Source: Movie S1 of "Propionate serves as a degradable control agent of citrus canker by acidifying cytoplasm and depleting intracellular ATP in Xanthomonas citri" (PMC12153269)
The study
The authors work with Xanthomonas citri subsp. citri strain CQ13 (Xcc), the bacterium that causes citrus canker. They test what propionate salts (sodium, potassium, ammonium) do to its growth, physiology and ability to cause disease, and study its genes for propionate metabolism.

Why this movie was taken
It is the no-treatment control of a set of four time-lapse movies. Wild-type cells were diluted from culture, placed on a pad of XVM2 medium without propionate and imaged at 28°C. The companion movies use the same strain on pads with 50 mM sodium, 20 mM potassium or 5 mM ammonium propionate. Single panel, greyscale transmitted-light images; the cells appear dark on a lighter background, and no fluorescent marker is mentioned. One image every 20 min, 6 frames; the printed clock runs from 0 to 100 min, with the label "no treatment". No scale bar is visible in the frames shown.

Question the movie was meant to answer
What do individual untreated cells do over time on the pad, as a baseline for comparison with propionate-treated cells?

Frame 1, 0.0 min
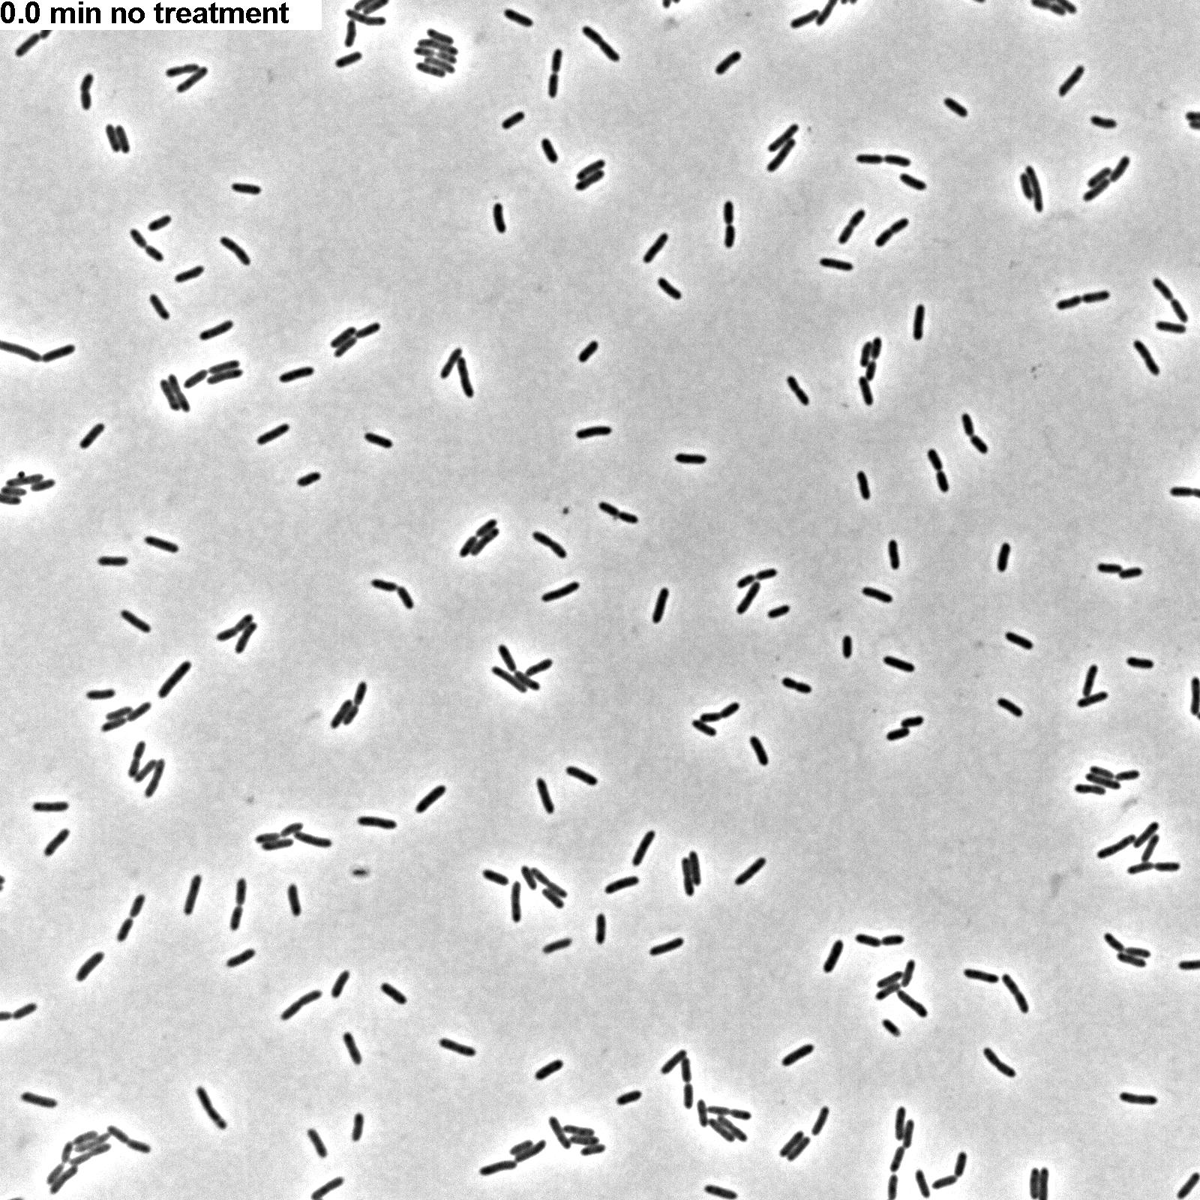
Xanthomonas citri is a rod-shaped Gram-negative bacterium that colonises the spaces between citrus leaf cells. XVM2 is a medium designed to resemble that habitat, and in xanthomonads it is known to switch on type III secretion genes. A growing rod takes up nutrients, inserts new envelope as it lengthens, copies and separates its chromosome, then assembles an FtsZ ring that pinches it into two daughters. Propionate could disturb this by acidifying the cytoplasm or by building up propionyl-CoA and related metabolites that block central metabolism. This untreated series asks how fast single cells lengthen and divide when that load is absent.

At the start, the population looks intact and unsynchronised. Nearly all rods are evenly phase-dark, as expected of cells that have kept their cytoplasm, and they range from short, probably newborn cells to rods about twice as long, some narrowed at the middle as if dividing. Many sit end to end, in V-shaped pairs, or side by side in small groups, which suggests daughters that stayed together after recent divisions, though some may simply have landed together. Open pad surrounds most of them, so crowding should not yet limit growth. One frame cannot show whether they are growing.

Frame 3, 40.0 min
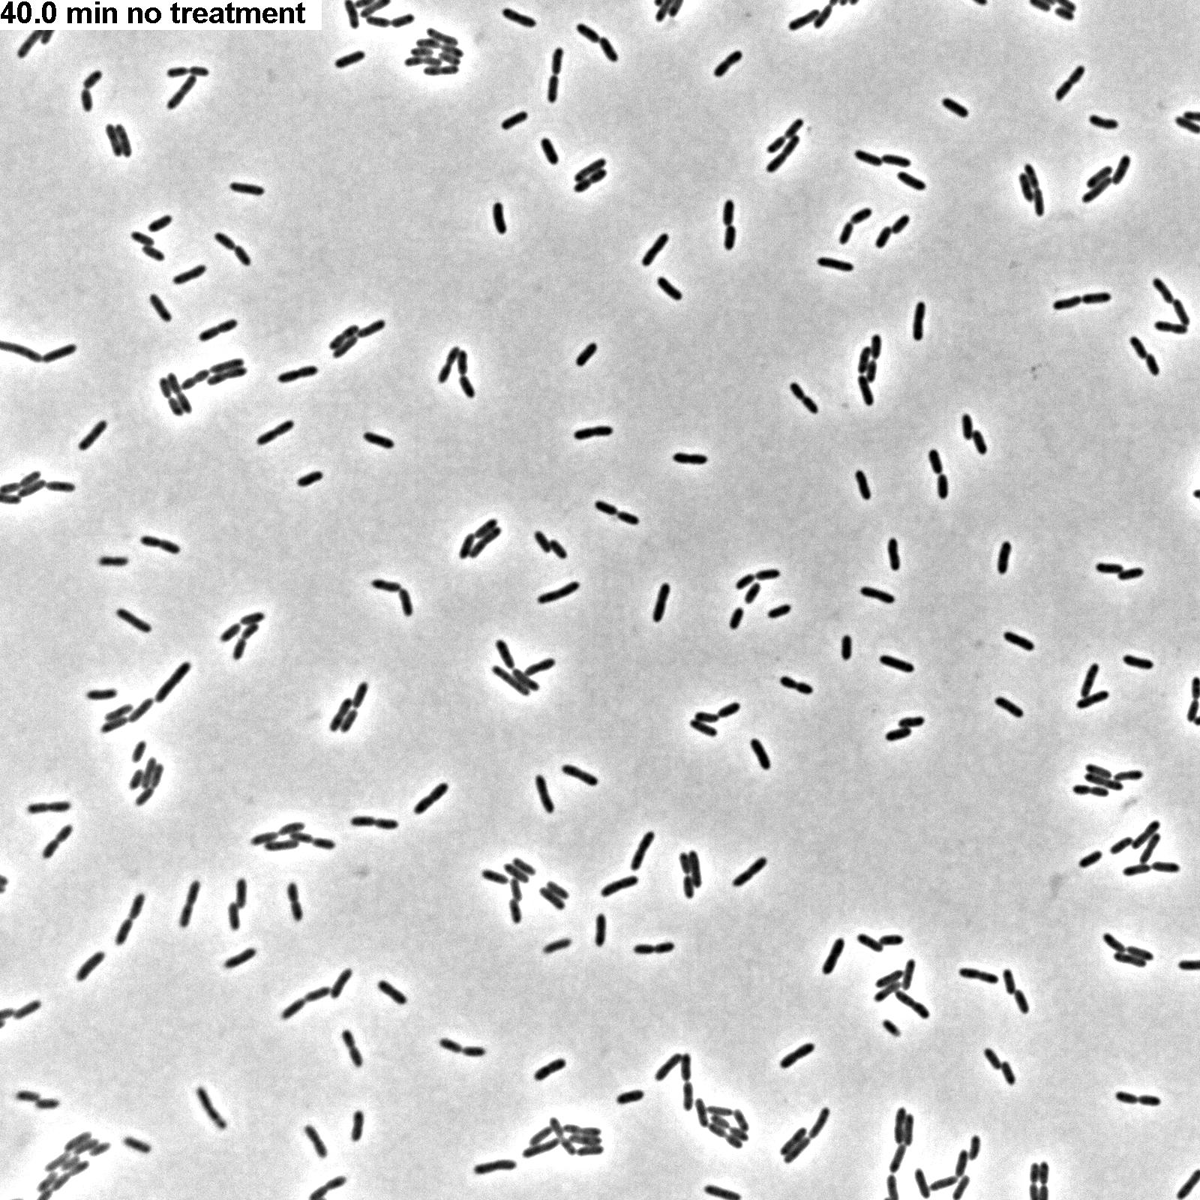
The untreated cells are growing and completing division, so the pad supports the whole cycle. Growth is slow but shared: cell area rises by about 16% in 40 minutes, and short rods gain about the same fraction as long ones. What differs is the stage of the cycle. Several long rods pinch at the middle or resolve into two daughters, and both arms of one V-shaped pair divide to make four cells, while short rods lengthen without dividing. Divisions this early probably finish rounds of chromosome replication and septum building begun before plating. A few rods do not lengthen at all, including one slightly bent long rod and one very short rod beside a cluster, so they are damaged or dormant rather than merely early in the cycle.

The daughters stay close, supporting the earlier reading that many pairs and clusters are siblings. Some bend at the new poles, and one end-to-end pair slips partly side by side. A zigzag group gains a cell and folds into a compact bundle. Growth pushing against adhesion to the pad and neighbours, plus uneven release of the last shared envelope, could explain this without swimming. Growing cells remain phase-dark, with no clear lysis.

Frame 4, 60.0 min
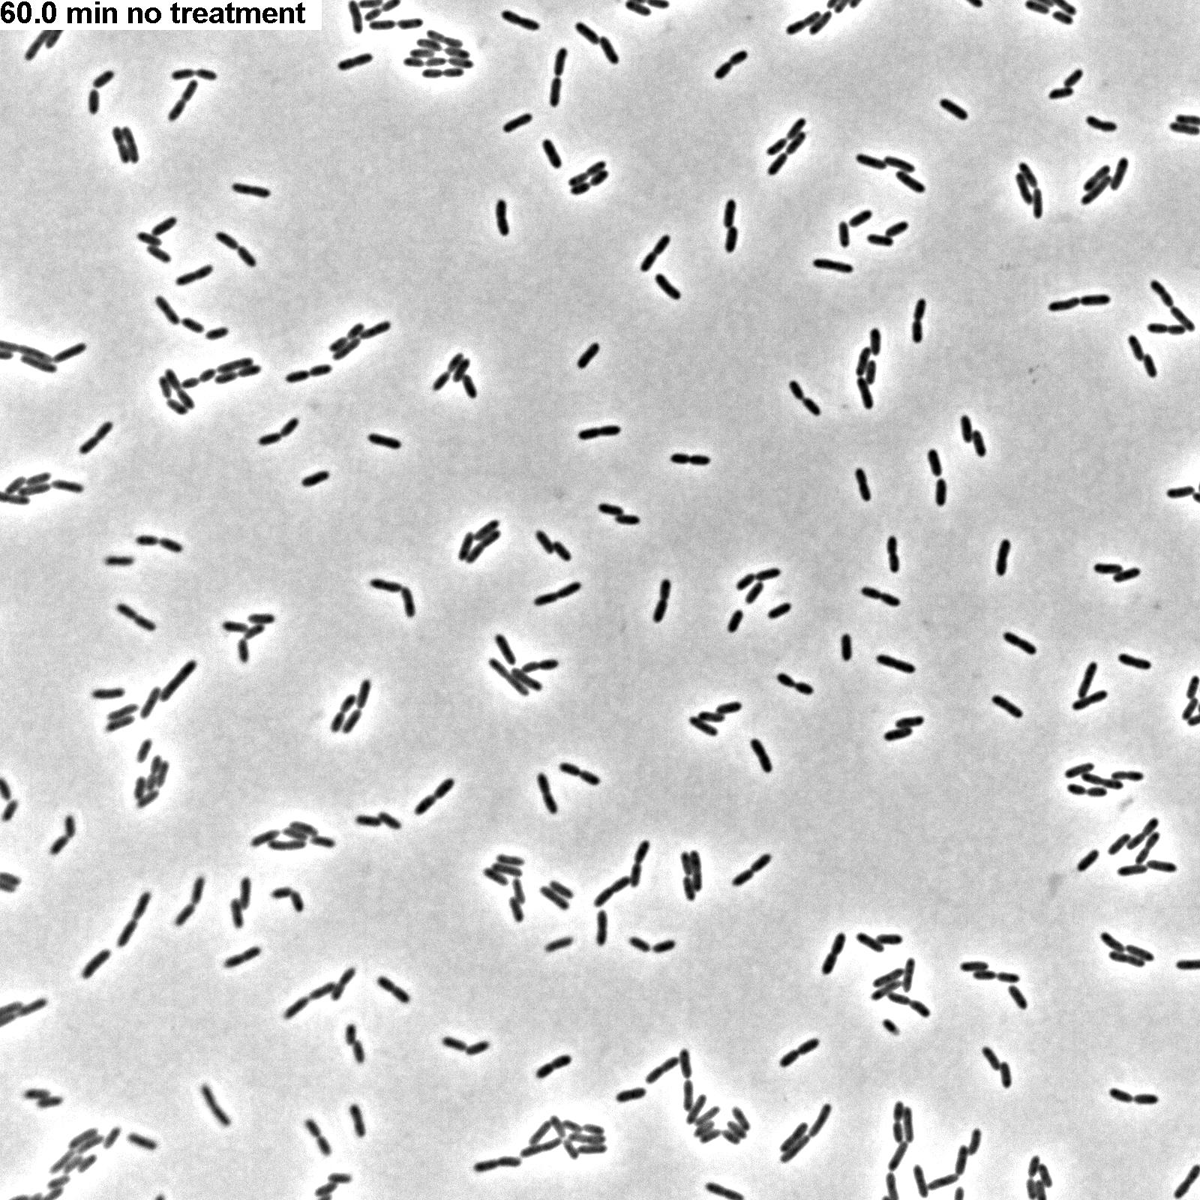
Septum completion and daughter separation are the most visible events of this interval, and growth underneath them has quickened: cell area rises by about 10% in 20 minutes, against 7 to 8% in each earlier 20-minute step. The population may be emerging from a lag after the move to the pad. Several rods that were straight or only faintly notched at 40 minutes are now clearly two cells, often bent at the new poles, and other long rods have deepened their midcell constrictions. Straight end-to-end pairs also kink, and some slip partly side by side. The bends suggest that the last shared envelope splits unevenly and acts as a hinge while the cells elongate against the pad; in other Gram-negatives, amidases and the Tol-Pal system complete this step (PMC7391070).

Division timing still differs between cells. Short rods lengthen in step with the rest but have not yet divided, whereas the few rods that failed to grow earlier still do not. One very long rod beside a cluster shows no clear constriction, so its division is probably late. One end-to-end pair has left its place, and a similar bent pair lies about a pair-length away. If it is the same pair, loose attachment, fluid flow or motility could have moved it. Cells remain phase-dark, without evident lysis.

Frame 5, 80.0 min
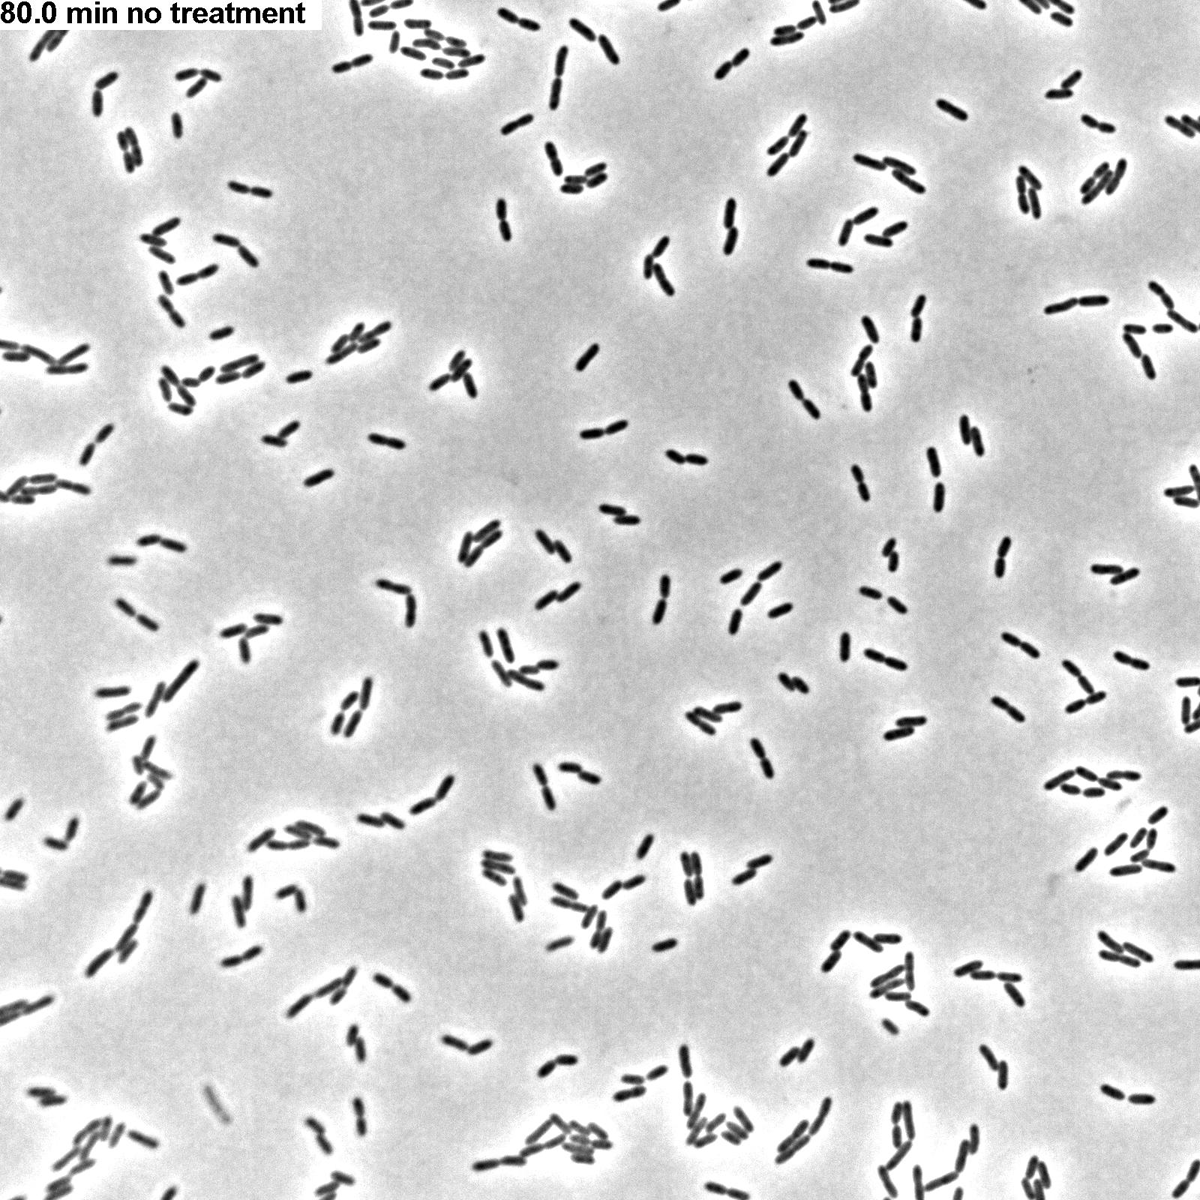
Daughter release now follows septation, and some cells leave their siblings altogether. Rods notched at 60 minutes have become separate or bent pairs, and both arms of one V-shaped pair have become two cells each, so division continues while cell area rises by about another 11%. The very long rod still lacks a clear constriction and has hardly lengthened since 40 minutes while others elongated by roughly a sixth. Its growth as well as its division is held back, though the population is not arrested.

Several pairs have lost one partner, while nearby clusters have gained or rearranged cells; one three-armed group now has a single rod lying apart. These shifts exceed what slow elongation could push. Once the last shared envelope is cut, weakly attached cells are probably carried by fluid, by their single polar flagellum, or by retracting type IV pili, which drive twitching of this species on agarose (PMC8389850); 20-minute gaps cannot separate these.

One isolated rod has turned from dark to pale while keeping its outline, as neighbours stay dark. It had not grown since the start and had been losing contrast slightly, so this looks like the collapse of an already failing cell, probably losing cytoplasm through a breached envelope, although lifting out of focus is possible. The very short rod that never grew has also lost some contrast. Such rare losses would set a low background of death for comparison with propionate.

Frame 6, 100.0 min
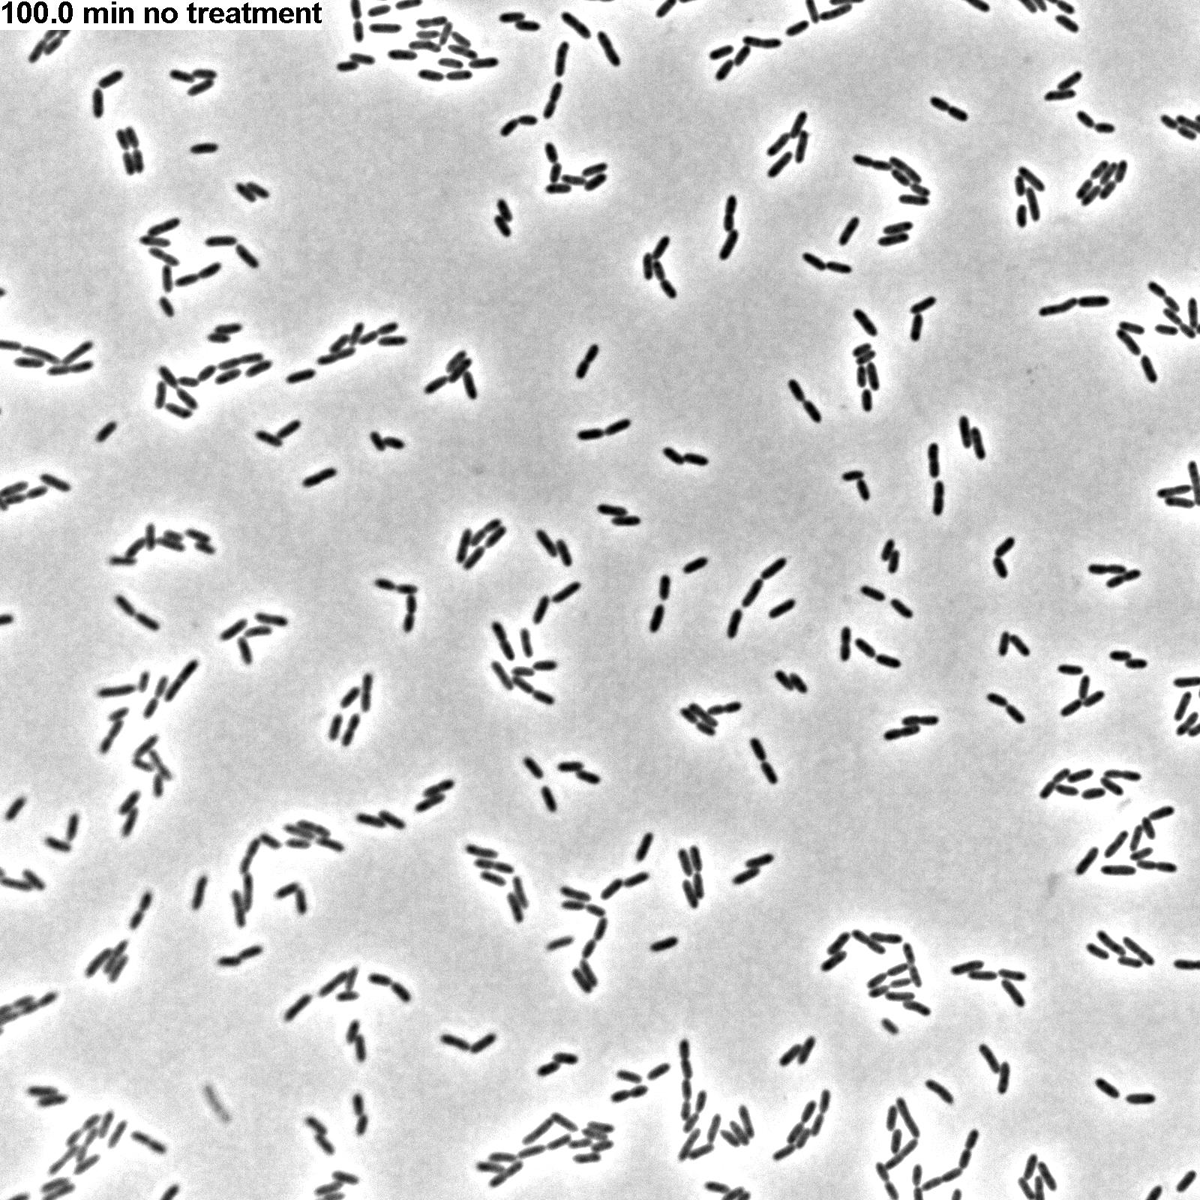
Untreated cells are still growing, dividing and separating at 100 minutes, with no sign of a general arrest; cell area rises by about 11 to 12% in this interval, as fast as in any before it. Both arms of one V-shaped pair have divided, making a bent chain of four, and isolated rods have become notched. Several straight pairs now form sharp Vs or lie side by side. Some of these swing wide within this one interval, while others have opened step by step since earlier frames, so a sudden break of the last envelope link and gradual pushing both remain possible. In other Proteobacteria, daughters are known to part gradually rather than by a fast mechanical snap (PMC4999543), which favours the gradual view. The very long rod now shows a lighter zone at midcell and may be narrowing there, which favours delay over a permanent block.

Cells also move between groups. A single rod and pair have become a seven-cell cluster, too large a gain for one division round, while nearby groups have lost members. Local growth therefore cannot be read from cluster size alone. Flow, motility or recapture by adhesion could contribute.

The pale rod stays pale and unlengthened, strengthening the case for death; its neighbours remain dark. The control baseline is slow, asynchronous proliferation with rare loss.

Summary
*Xanthomonas citri* multiplies as a rod that takes up nutrients, lengthens, divides at midcell and then frees its daughters. At 0 min the untreated population was mixed, with newborn-length rods beside longer, notched ones. By 40 min the advanced cells had divided, probably finishing cycles begun before plating. From 40 to 60 min more rods constricted, and sister pairs bent at their new poles or slid side by side. Between 60 and 80 min some daughters left their siblings, and by 100 min cells had collected in new groups.

Growth was shared by nearly all cells. Cell area at isolated sites rose by about 16% by 40 min and 58% by 100 min, in similar proportion for short and long rods, and it quickened from about 7% to 11–12% per 20 min. Uneven division timing therefore mainly reflects different starting stages, and later divisions include cells that grew on the pad. A few rods never grew, and one of these turned pale between 60 and 80 min and remained so, probably dead. XVM2 thus supported growth without visible crowding arrest.

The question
Clearly for growth, partly for division timing: untreated cells grow, divide asynchronously, separate and mostly stay phase-dark. The 0 and 100 min frames show this best, and 40 to 80 min show the intermediate steps. The area gain corresponds to a doubling time of roughly 200 min at first and about 125 min by the end, the speed-up suggesting recovery from a lag. Area was measured; lineages were not counted.

The movie is too short to follow several generations, and its sampling is too coarse to time constriction or tell active movement from drift. Migration makes cluster size a poor measure of growth. Contrast cannot prove viability or reveal internal pH and metabolism. Alone it shows nothing about propionate's effect, but it sets the scale: by the same measure, cells on the companion pads gained about 3% with sodium propionate and none with ammonium propionate.

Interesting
First, sister pairs form sharp Vs from 60 to 100 min, some between two frames and others over several. Uneven splitting of the last envelope link could hinge them; sliding during growth could do the same. Confidence in a sudden break is low. Second-scale imaging with membrane dye, plus amidase or Tol-Pal mutants, would test this.

Second, at least four rods do not grow while neighbours multiply, including one very short rod beside a dividing cluster that also loses contrast by 80 min. They could be dormant, damaged or dying. I am sure of the lack of growth, unsure of its cause. The rod that paled was one of them: it never lengthened and dimmed slightly before the abrupt loss, so damage before plating is likelier than a failed division on the pad. A separate very long rod nearly stopped lengthening after 40 min, then showed a paler midcell at 100 min, perhaps a late division. Membrane-potential and permeability dyes with longer tracking would separate these.

Third, cells leave siblings and join other groups, mainly from 80 min, as in the seven-cell cluster at 100 min. Flagellar movement, type IV pilus twitching, flow or adhesion could explain it; confidence in relocation is high, in mechanism low. Compare flagellum, pilus and adhesin mutants under faster imaging.

